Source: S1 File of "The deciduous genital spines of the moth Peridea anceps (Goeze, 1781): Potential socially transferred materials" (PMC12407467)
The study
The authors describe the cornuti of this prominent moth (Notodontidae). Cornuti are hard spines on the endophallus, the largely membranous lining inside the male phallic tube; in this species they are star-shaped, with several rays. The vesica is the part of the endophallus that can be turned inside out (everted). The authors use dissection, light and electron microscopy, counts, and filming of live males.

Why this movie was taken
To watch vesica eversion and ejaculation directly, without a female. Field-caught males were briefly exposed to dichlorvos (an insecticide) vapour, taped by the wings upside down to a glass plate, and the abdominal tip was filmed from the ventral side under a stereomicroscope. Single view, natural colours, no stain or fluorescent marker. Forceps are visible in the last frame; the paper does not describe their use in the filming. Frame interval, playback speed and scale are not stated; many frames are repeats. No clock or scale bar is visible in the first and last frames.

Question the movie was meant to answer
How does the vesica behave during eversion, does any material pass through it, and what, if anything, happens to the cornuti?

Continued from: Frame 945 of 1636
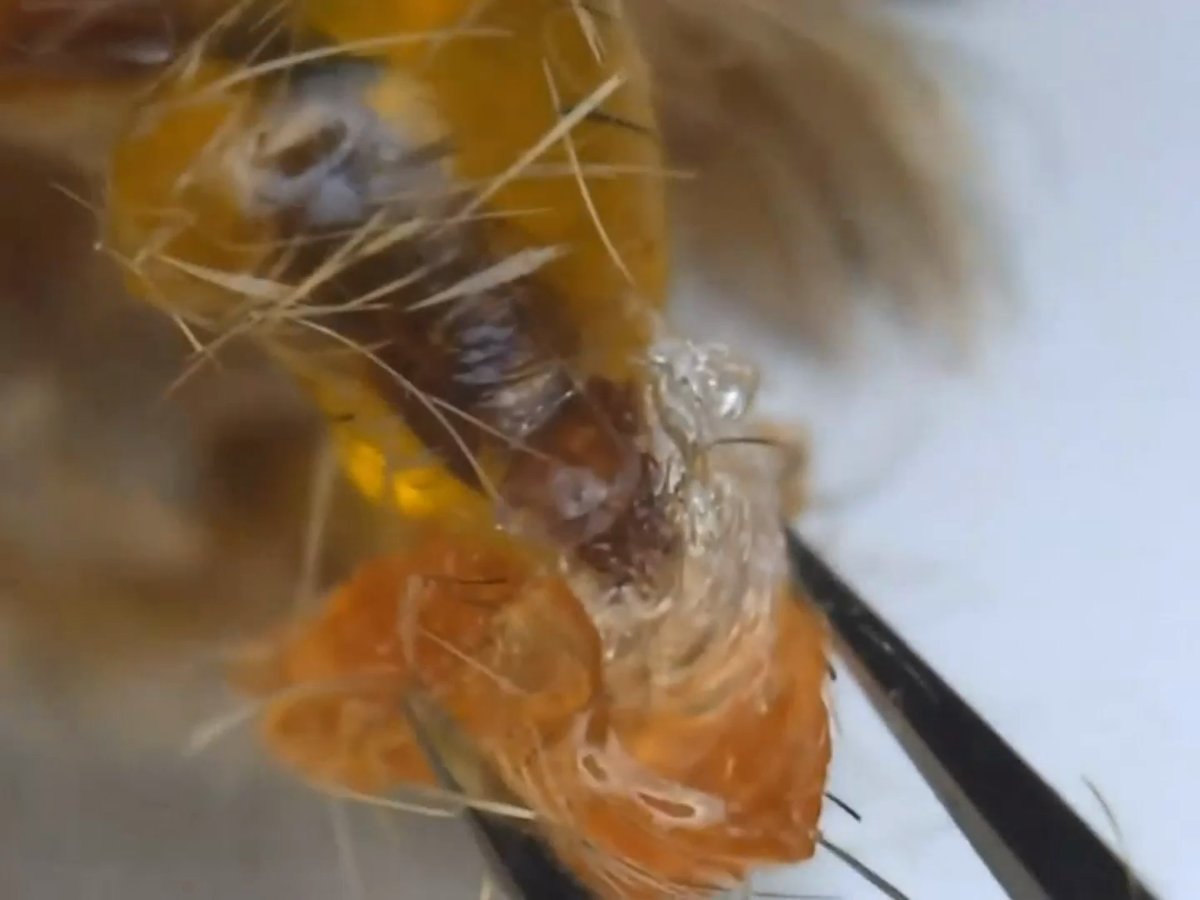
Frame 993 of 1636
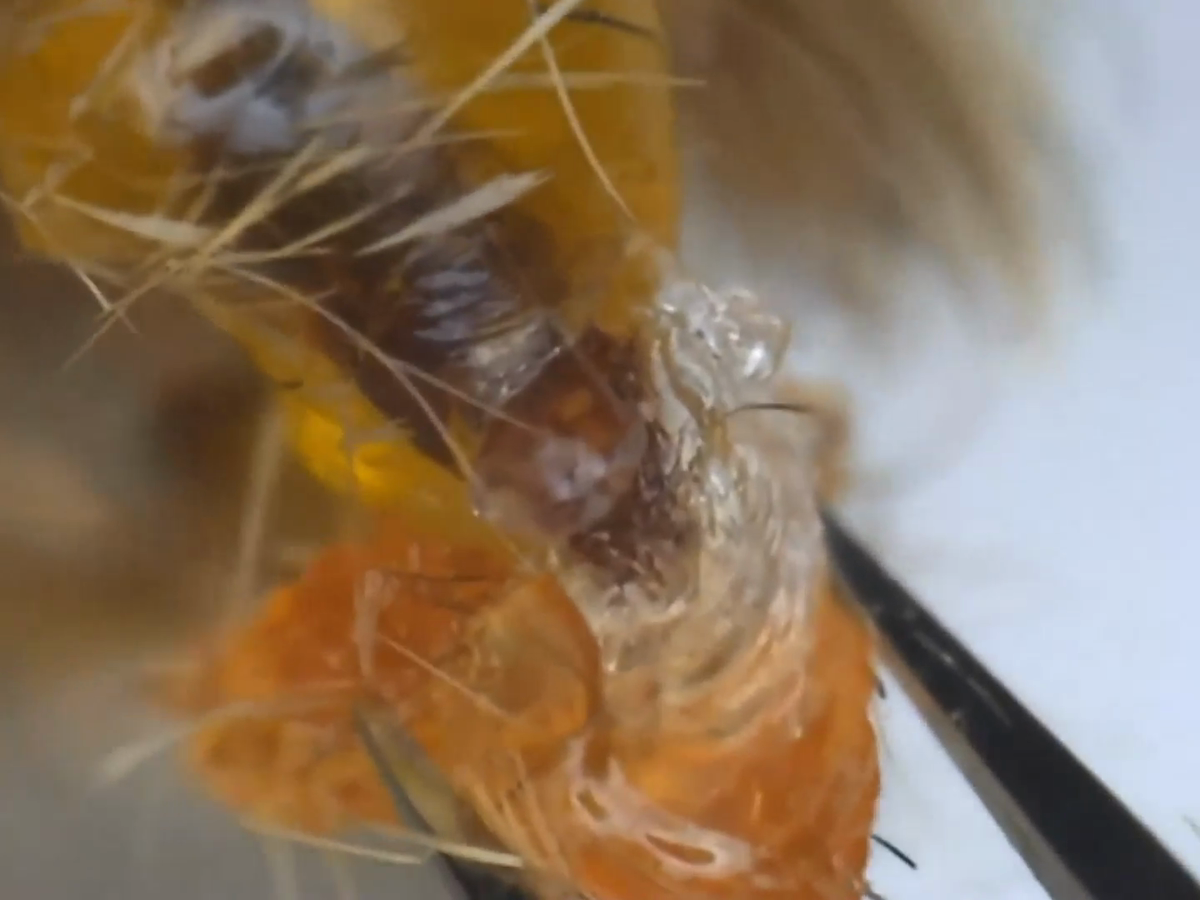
The male neither inflates nor withdraws the vesica and discharges nothing new. The vesica, cornuti patch, ridged column, spermatophore and both forceps arms all enlarge gradually by about the same proportion, roughly a fifth, so this is increasing magnification and not swelling or growth.

The spacing between the vesica and the held spermatophore otherwise stays the same. The pale folded sheet neither stretches nor tears, and the forceps keep their grip without a clear pull, so this interval does not test how strongly the spermatophore is anchored. Its fixed folds again fit secretion that has already set, with no stream feeding it.

The closer view brings out a dark, rough-textured zone where the column meets the sheet. It could be a patch of spines catching the secretion, which would help explain the firm attachment, but wrinkled cuticle or scale fragments would look similar. No star-shaped rays are resolved and no dark point separates from the tissue, so cornutus shedding remains undemonstrated.

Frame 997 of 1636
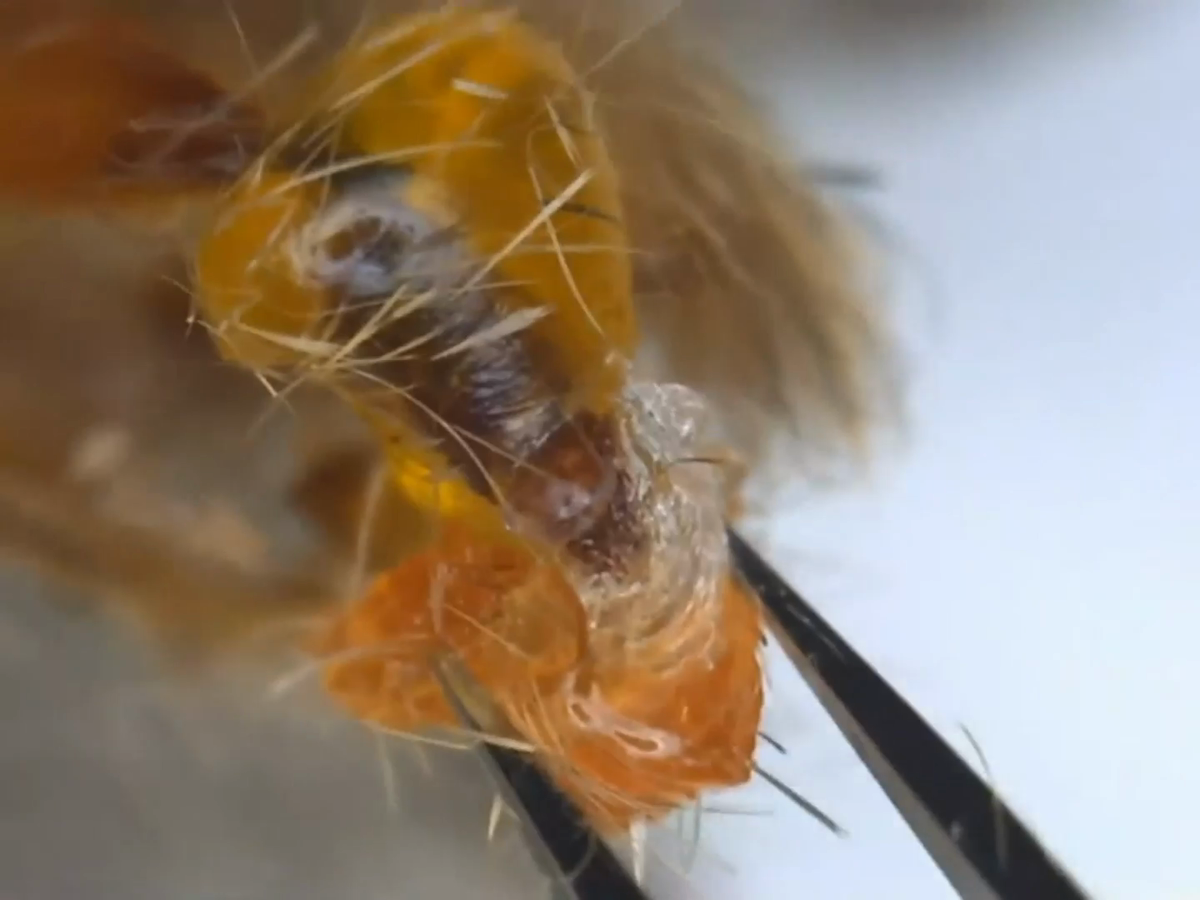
The male does not deflate, withdraw or discharge here. The vesica, ridged column, spermatophore and the gap between the forceps tips all shrink together by about a third in one step and keep their arrangement, so this is lower magnification and not loss of haemolymph from the vesica.

The wider view puts the parts back in sequence. The phallus's dark end lies beside a smaller rounded lobe of the vesica, and a larger lobe bulges beyond. The cornuti patch sits between them, and the column runs from it to the pale sheet and spermatophore. Translucent yellow membrane flanks the column on both sides, so the column probably lies in a furrow of the inflated wall or shows through it. This supports attachment of the spermatophore far from the phallus, as expected if secretion left near the vesica's distal end, though its passage remains unseen.

The sheet holds without tearing, and no cornutus is seen coming loose.

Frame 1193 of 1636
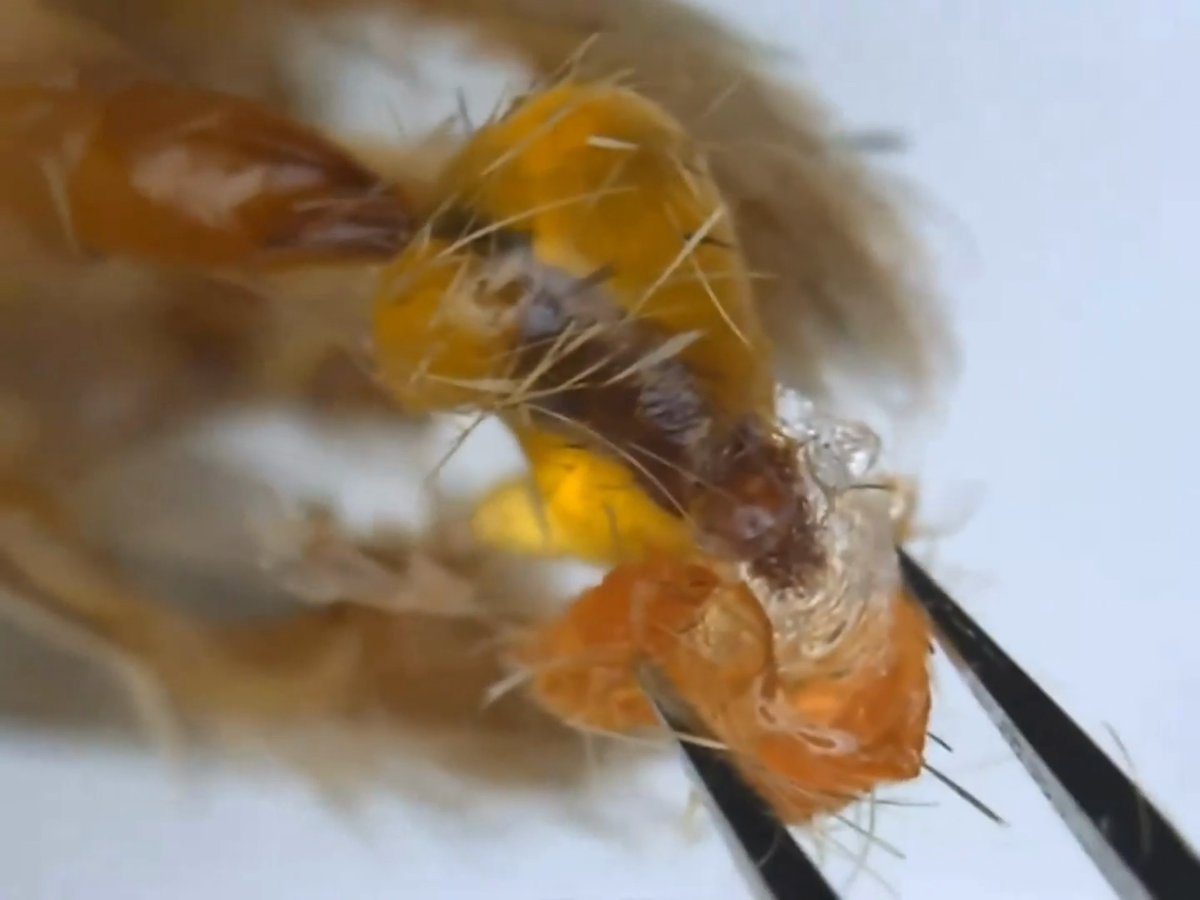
The male does not clearly evert further, withdraw or discharge, but handling now shows that phallus, vesica and spermatophore hang together as one linked chain. After a slow drop in magnification, the specimen shifts abruptly. The abdominal tissue behind moves away and bright gaps open around the vesica, while the vesica keeps nearly the same place against the spermatophore in the forceps. The timing suggests that the body or forceps was moved, although a body twitch is possible.

The phallus now shows more of its length, tapering straight to the vesica, which supports eversion from that end. Another rounded yellow lobe appears beneath the ridged column. Dark tissue moves off it as it appears, so it was probably uncovered, not newly inflated. The vesica stays full, as expected if fluid is still held inside.

The pale sheet keeps its folds and does not tear, so the spermatophore remains firmly anchored. The dark points where it meets the column are still unresolved, and no cornutus is seen coming loose.

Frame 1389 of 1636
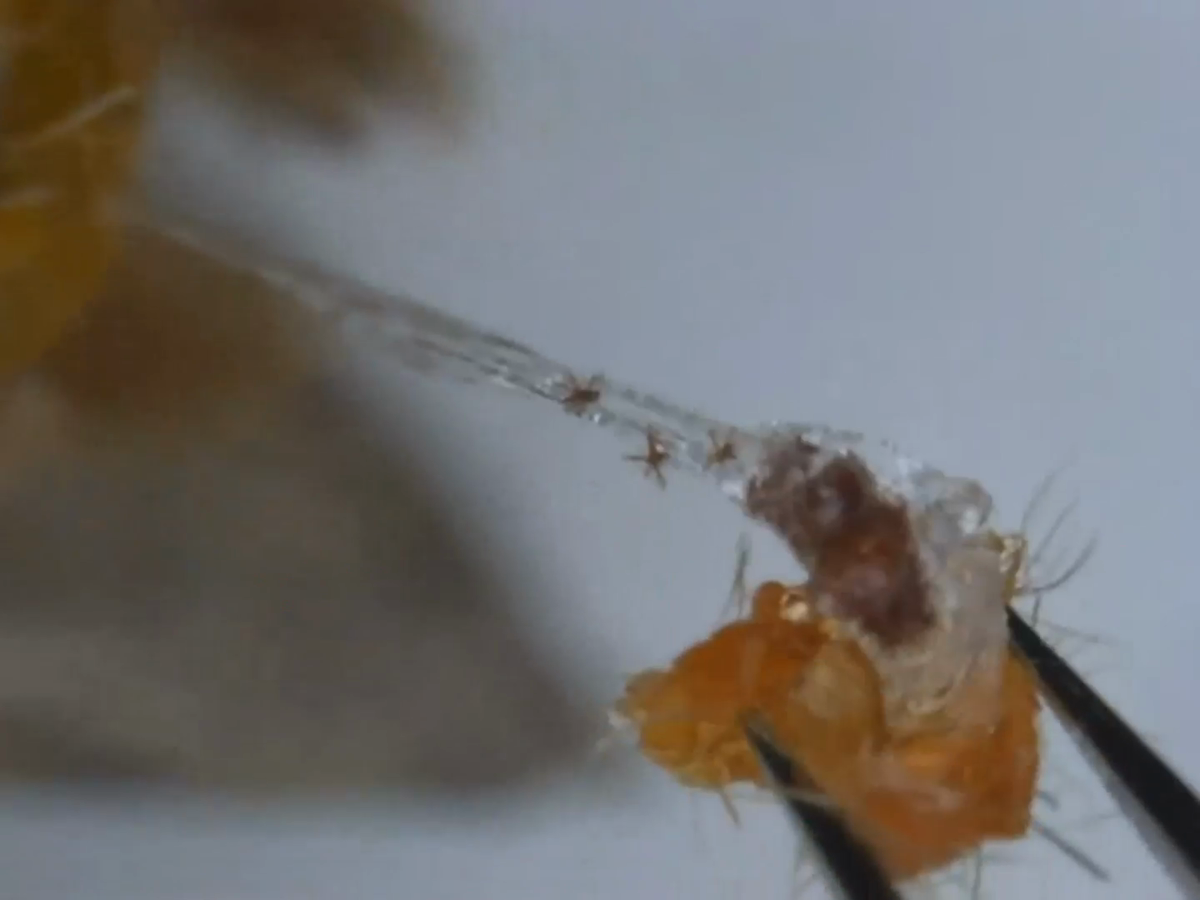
The male's spermatophore now comes away from the vesica with cornuti on it, the first clear evidence in this film that these spines detach. As the forceps and body separate, the dark lump at the end of the ridged column leaves with the spermatophore, and the authors' labels identify it as cornuti. The ridged column itself stays on the vesica with the pale cornuti patch, so it may still be pleated membrane or the lining of the ejaculatory path.

A transparent strand, labelled collum (the spermatophore's neck), is drawn out of the vesica's distal end. At first no star is clear of the vesica. Then star-shaped cornuti pass its edge one after another, and the third moves steadily further from it. Three stars end up along the collum with spacing that changes by no more than about a tenth, so this part slides out and does not stretch, although stretching nearer the vesica is possible. This shows material leaving through the vesica, but by traction, not witnessed ejaculation.

Much of the lump already lay beyond the column before the pull, its rough end set against the pale folds of the spermatophore. The cornuti may therefore have loosened during eversion or discharge and stuck to setting secretion; pulling could also have torn some free. The patch and column remain on the still-rounded vesica, so shedding may be incomplete.

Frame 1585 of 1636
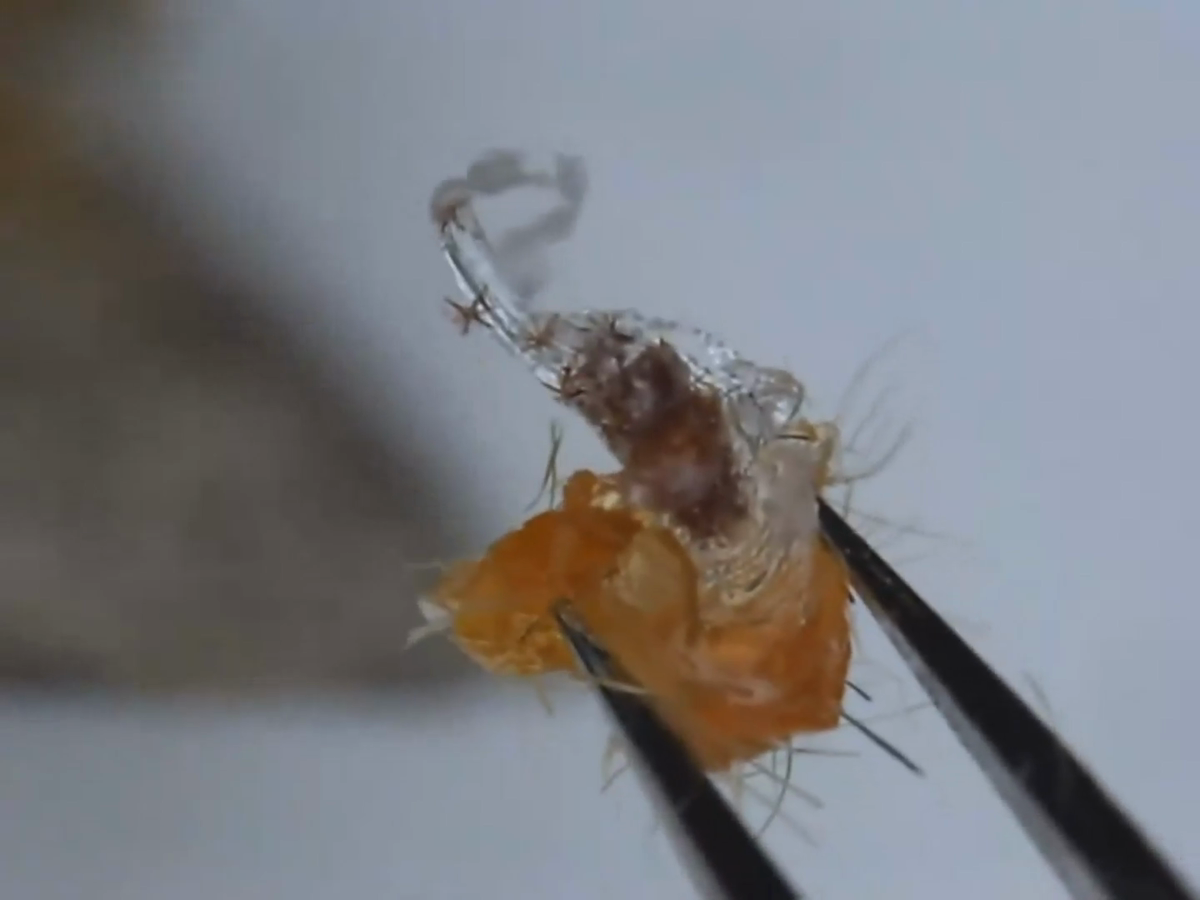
The spermatophore is now free of the male, and its collum carries cornuti away with it. The transparent collum is first drawn taut toward the vesica, then lets go within about three frames and springs into a bend. Over roughly the next thirty frames its loose end draws in toward the outermost star, and after that it curls more slowly into a hook. Stored elastic tension in a set secretion would explain the first recoil, and viscous relaxation or drying the slower stages.

The end beyond the outermost star looks roughly two-fifths shorter in the hook than when taut, while the three stars keep nearly the same spacing. Stretching was therefore probably concentrated in the part nearest the vesica. Part of the shortest appearance is the end turning out of focus, since it later looks longer again, and a piece left behind could also shorten it.

Sharper focus shows rays projecting from the edge of the dark mass, supporting its identity as packed cornuti. The spines stay stuck through the recoil, so they are firmly held in or on the secretion. Because forceps pulled the spermatophore out, the film shows that cornuti detach, but not whether ejaculation alone would shed them. With the vesica blurred or out of view, any that remain cannot be counted.

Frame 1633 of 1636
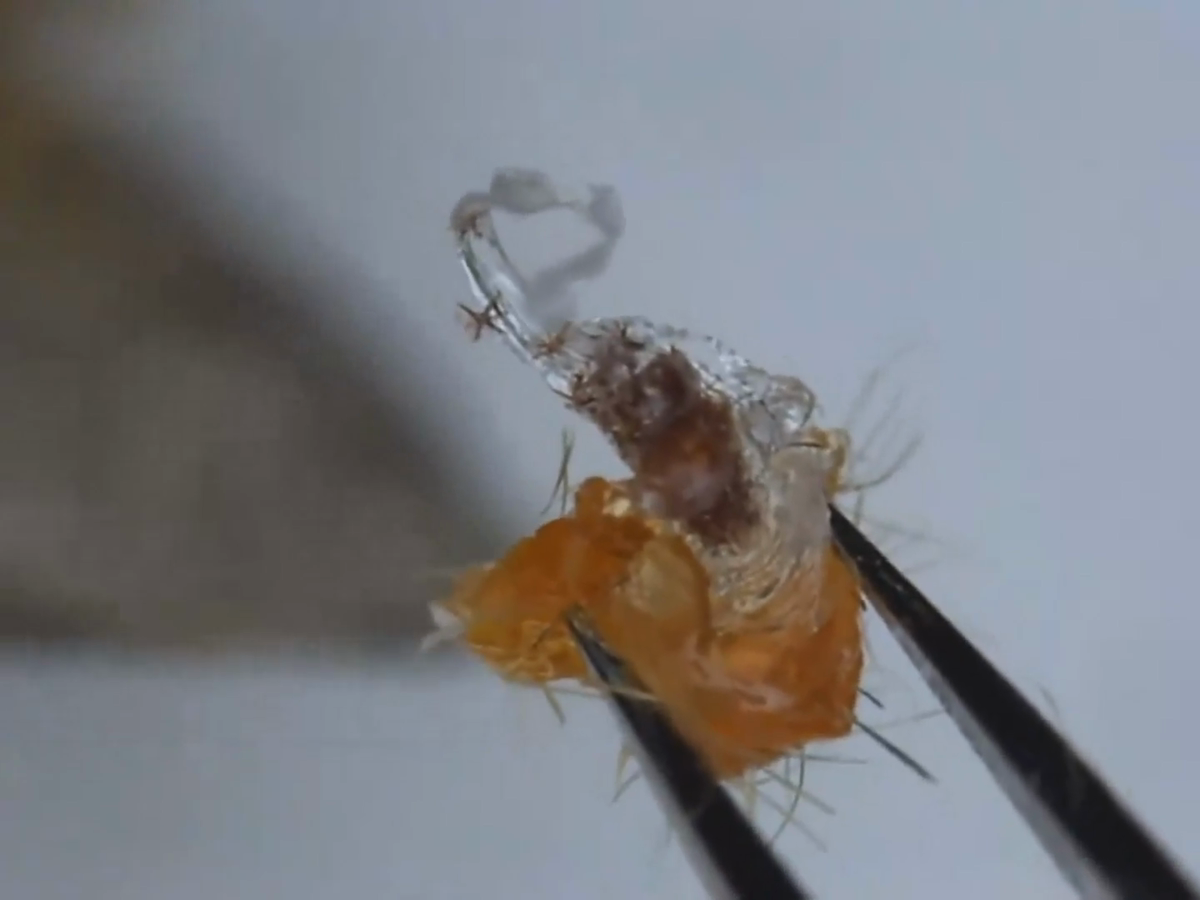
The freed spermatophore holds together, and only its collum still changes shape. The whole piece drifts slightly with the forceps while the blurred background, probably the moth's body or wing, drifts the other way, which confirms that it is no longer tethered to the male. The hooked end of the collum bends slowly and steadily toward the packed cornuti, and its loop widens a little. After the fast elastic recoil, this creep fits slow relaxation or drying of a set secretion, although sagging or a change of tilt could contribute.

The three star-shaped cornuti stay on the collum with nearly unchanged spacing, and the dark mass sheds none, so the secretion holds them firmly.

The film therefore shows cornuti leaving the male with the spermatophore, but only after forceps pulled it out. Passage of the collum from the vesica was seen during that pull, not as spontaneous ejaculation. Deposition of cornuti in a female remains an inference, and the number left on the vesica is unknown.

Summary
In moths generally, haemolymph pressure everts the vesica, and gland secretions passing through it set into a spermatophore inside the female. The opening title says the film shows ejaculation and that the original lasted about ten minutes, so it is condensed. In this male, the vesica was already everted and a spermatophore already outside in the first view (frame 93), so neither eversion nor spontaneous discharge was filmed. The vesica stayed distended through prodding and after the instrument left (frames 133-593), probably held by pressurised or trapped haemolymph. Vesica and spermatophore swung together as the instrument worked (frames 137-525), and the spermatophore sprang back after each push, as if elastically anchored. After an apparent cut near frame 597, forceps held the spermatophore. Closer views (frames 773-997) showed the phallus, the vesica with its labelled cornuti patch, and a dark, rough zone meeting the spermatophore's pale, folded part. Between frames 1193 and 1389 the spermatophore was pulled away, carrying a dark mass labelled cornuti and drawing from the vesica a transparent collum bearing three star-shaped cornuti. Near frame 1467 the collum came free, recoiled, drew in and then curled. At frame 1633 the cornuti still adhered.

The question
The movie answers partly. It shows clearly that cornuti leave the male with the spermatophore: stars on the collum and a packed, rayed mass are visible in frames 1389, 1585 and 1633. How the vesica everts is not answered, because it is already out at frame 93; frames 93-593 show that it stays distended without rhythmic pulsing, although it tilts, mostly in step with the instrument. Material passes out through it: the collum and its stars emerged from the vesica's distal end around frames 1240-1327, but under forceps traction, not in witnessed ejaculation. Much of the packed mass already lay beyond the ridged column, against the spermatophore, before that pull (frames 945-1193). Loosening during discharge is therefore likely, but tearing by the forceps is not excluded. How many cornuti stayed behind, and whether females receive them, remain open.

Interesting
1. The spermatophore had a cohesive body and distinct collum without a female tract (frames 93-1633). In the moth Tortrix viridana, dichlorvos-treated males also ejaculate material that hardens quickly, and in mating pairs the collum is the most rigid ejaculate and enters late (PMC10334621). The male's secretions may set, and the vesica may shape the collum, unaided. I am fairly sure of the cohesion, less of the shaping. Compare spermatophores from mated females, and section an everted vesica with its collum inside.

2. Most detached cornuti were packed near the spermatophore body, with three stars spaced along the collum (frames 1389-1633). The packed ones may have left with early secretion and the three with the later collum, as setting secretion gathered spines from a dense field. The arrangement is clear; the cause is a guess. Map cornuti or empty sockets before eversion, after undisturbed discharge and after traction, and examine the bases by electron microscopy for clean breakage planes.

3. The collum recoiled when freed, drew in and then curled slowly without shedding its stars (frames 1465-1633). Its free end looked roughly two-fifths shorter in the hook than when taut, while the star-bearing part kept its spacing. It may be a viscoelastic tether whose spine-bearing part is stiffer. The recoil is clear; foreshortening, a piece left behind or drying could explain some of the rest. Stretch fresh collums in humid and dry air, measuring recoil and spine retention.

